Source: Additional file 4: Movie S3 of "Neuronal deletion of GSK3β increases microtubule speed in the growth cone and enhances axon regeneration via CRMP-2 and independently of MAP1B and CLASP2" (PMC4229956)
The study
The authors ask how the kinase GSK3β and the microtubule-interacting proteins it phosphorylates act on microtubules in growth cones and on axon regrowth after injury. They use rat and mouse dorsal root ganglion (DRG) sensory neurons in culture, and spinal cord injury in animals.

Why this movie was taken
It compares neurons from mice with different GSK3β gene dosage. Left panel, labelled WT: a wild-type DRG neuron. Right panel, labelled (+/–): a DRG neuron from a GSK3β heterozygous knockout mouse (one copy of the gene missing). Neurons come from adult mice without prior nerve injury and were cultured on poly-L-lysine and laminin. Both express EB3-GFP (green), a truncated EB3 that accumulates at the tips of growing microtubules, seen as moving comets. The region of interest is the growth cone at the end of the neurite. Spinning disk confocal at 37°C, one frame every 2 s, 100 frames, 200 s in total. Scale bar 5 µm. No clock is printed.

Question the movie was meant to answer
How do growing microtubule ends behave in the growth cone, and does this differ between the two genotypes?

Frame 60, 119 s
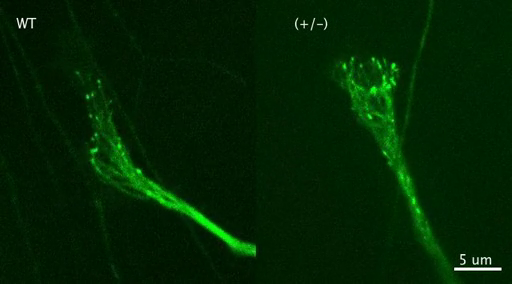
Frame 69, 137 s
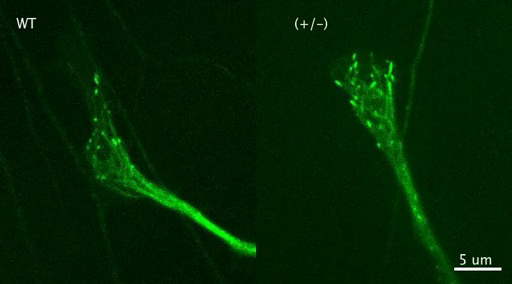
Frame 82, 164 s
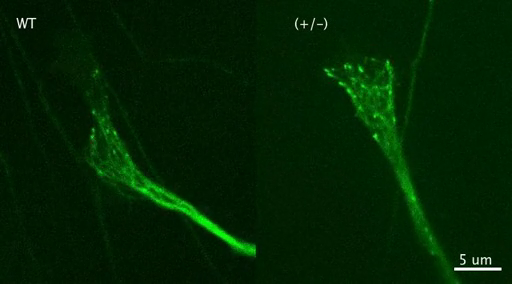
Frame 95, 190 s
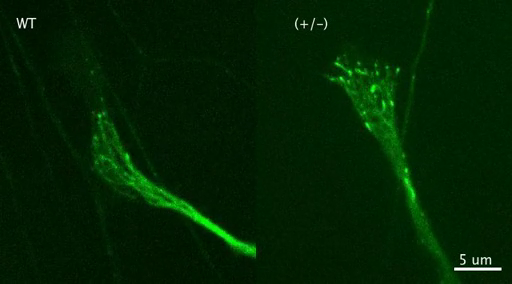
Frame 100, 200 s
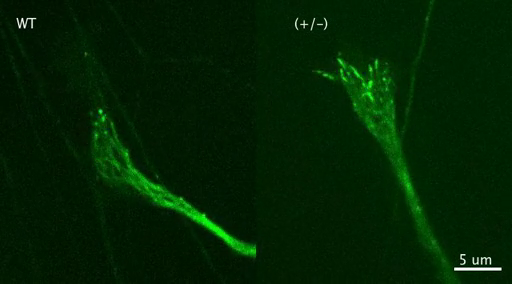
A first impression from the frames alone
A recurrent mid-cone spot from which fans of growing microtubule ends seem to emerge. Seen: at 190 s a compact, hooked, bright EB3 signal sits mid-cone. By 194 s it is a cluster of separate comets, and at 200 s a star- or Y-shaped convergence with streaks pointing to the front and toward the lobe, at nearly the same place. A bright comet cluster lay close to this position at 32 s, before the 34-40 s wave, and at 119-125 s, before the second fan. Known: growing ends should mainly enter a cone from the axon, but non-centrosomal nucleation and rescue sites exist in neurons. Inference: a local site of nucleation (augmin/gamma-tubulin or an organelle), clustered rescue, or a crossing point where tracks diverge may launch these waves. This differs from the notes' picture of ends simply supplied from the shaft or let go by a crosswise band. Projection overlap of ends arriving from the neck is the main alternative.

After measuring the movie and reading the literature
Bright mid-cone spot: launch site not shown
In one nerve growth cone, growing microtubule tips repeatedly gather at a mid-cone spot, but they do so at most other places too, and this movie cannot tell whether any tips are made there or only meet and pass through.

First, what cannot be claimed. The test this idea needs, backtracking every comet to its origin, cannot be done reliably at 2 s per frame in this crowded cone. When I added artificial fans of 4-12 comets to the pixels, neither tracking (p 0.05-0.16) nor flux recovered most of them. Negative results below are weak.

What is seen, in one heterozygous cone: the spot is empty in frames 91-92, a comet appears in 93 with no visible precursor, a bright body stands there in 95, two ends lie ahead of it in 98-99, and a star is seen in 100. So the reader's late images are real. The claimed recurrence is not distinctive: a comet is present within 6 px in 95% of frames, against a median of 89% for other cone positions.

Do fans come from it? For: 10 of 20 tracks touching the spot start there, somewhat above the typical 41% elsewhere (72nd percentile; 94th at the strictest threshold). Three of nine birth tests gave p<0.05. Net flux was outward in the two earlier windows. Against: six of nine birth tests were not significant, z is about 1, births are not clustered in time and space, 8 of 20 tracks also end there, 8 of 10 births have a nearby earlier detection and may be broken tracks, and net flux in the late window was inward. Across the cone only 6 of 67 comets in the three waves were born at the spot, though many of the 67 never approach it.

Single comets show that arrival does happen. One reaches the star from behind in frames 96-100, another follows a curved filament to the place in frames 10-20, and ends lie on a crosswise arc there in frames 55-62, one then moving forward. Streaks cross this depth from the rear. My best reading is a busy meeting point of axial and curved tracks with some local restarts, about 65%. Local rescue, nucleation and focus shifts remain open; sharpness falls slightly in frames 96-100.

The paper measures speed, number and tip distance, not origins. A true organising centre is known in worm dendritic growth cones, and comet formation at neurite tips in hippocampal neurons. What remains here is ordinary local appearance of ends, not a demonstrated launch site.

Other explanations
1. Focal nucleation or rescue site, about 10%. For: 3 of 9 birth tests p<0.05; start fraction at the 94th percentile at threshold 24; positive net flux in two windows; late local appearance. Against: 6 of 9 birth tests not significant, z about 1, net flux -2 in the late window, occupancy not special. Not excluded, because the tests miss injected fans.

2. Distributed rescue or nucleation in the mid-cone, about 15% as the main cause and likely a contributor. For: 10/21, 12/24 and 8/22 comets in the windows are first seen within the window; 4 and 5 new detections in frames 93 and 96 over about 3x3.4 µm. Against: births not clustered in time; frames picked after the fact; many may be link breaks (8 of 10 at the spot).

3. Focus change, about 10% for the late episode. For: bright in 93, dim in 94, bright in 95; fibre sharpness 0.040 to 0.034 and shaft 0.046 to 0.033-0.040 over frames 96-100. Against: similar shaft values earlier; frames 93-95 precede most of the drop.

4. Different birth hotspots near (382,86) and (390,118), z 3.6-4.7. They edge the dense right bundle and background falls 120 to 101 after birth, so probably comets becoming detectable; they move with threshold.

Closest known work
Nearest: PMC7375809 (opened), a C. elegans dendritic growth cone centre from which EBP-2 comets emerge in both directions (0.44/s in 3.2 µm) with gamma-TuRC. Same: ends seeming to start at one growth-cone region. Differs: dendrite, bidirectional, not found in the axon, source demonstrated.
PMC5304320 (opened): EB3 emanation at neurite tips depends on TPX2 in hippocampal neurons. Same: ends starting locally at tips. Differs: regional, not a focal spot.
PMC4947180 (abstract and passages): augmin/gamma-TuRC non-centrosomal nucleation in neurons.
PMC6056669 (passages): comet tracking in mouse DRG growth cones; no launch site in passages read.
PMC12876149 (passages): adult DRG EB3 comets mostly anterograde.
PMC6225807 (abstract only).
Left as new: nothing demonstrated; a focal spot in a sensory axon would be new if shown.

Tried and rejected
Births at the spot (3 thresholds x 3 radii), traffic ratio, scan over cone, space-time pairs, start fraction among touching tracks, precursor check, net flux, count-level and pixel-level injections. My first conclusion, that most tips only pass through, is withdrawn: 10 of 20 touching tracks start at the spot, and pixel-level injections were mostly missed. The a check injection only added births to the count and did not test detection. Bundle-edge hotspots were rejected as findings. Tracks under 4 frames are dropped, so births after frame 97 are invisible. Missing and not possible here: faster frames, z-stacks, lattice and gamma-tubulin labels, nocodazole washout.

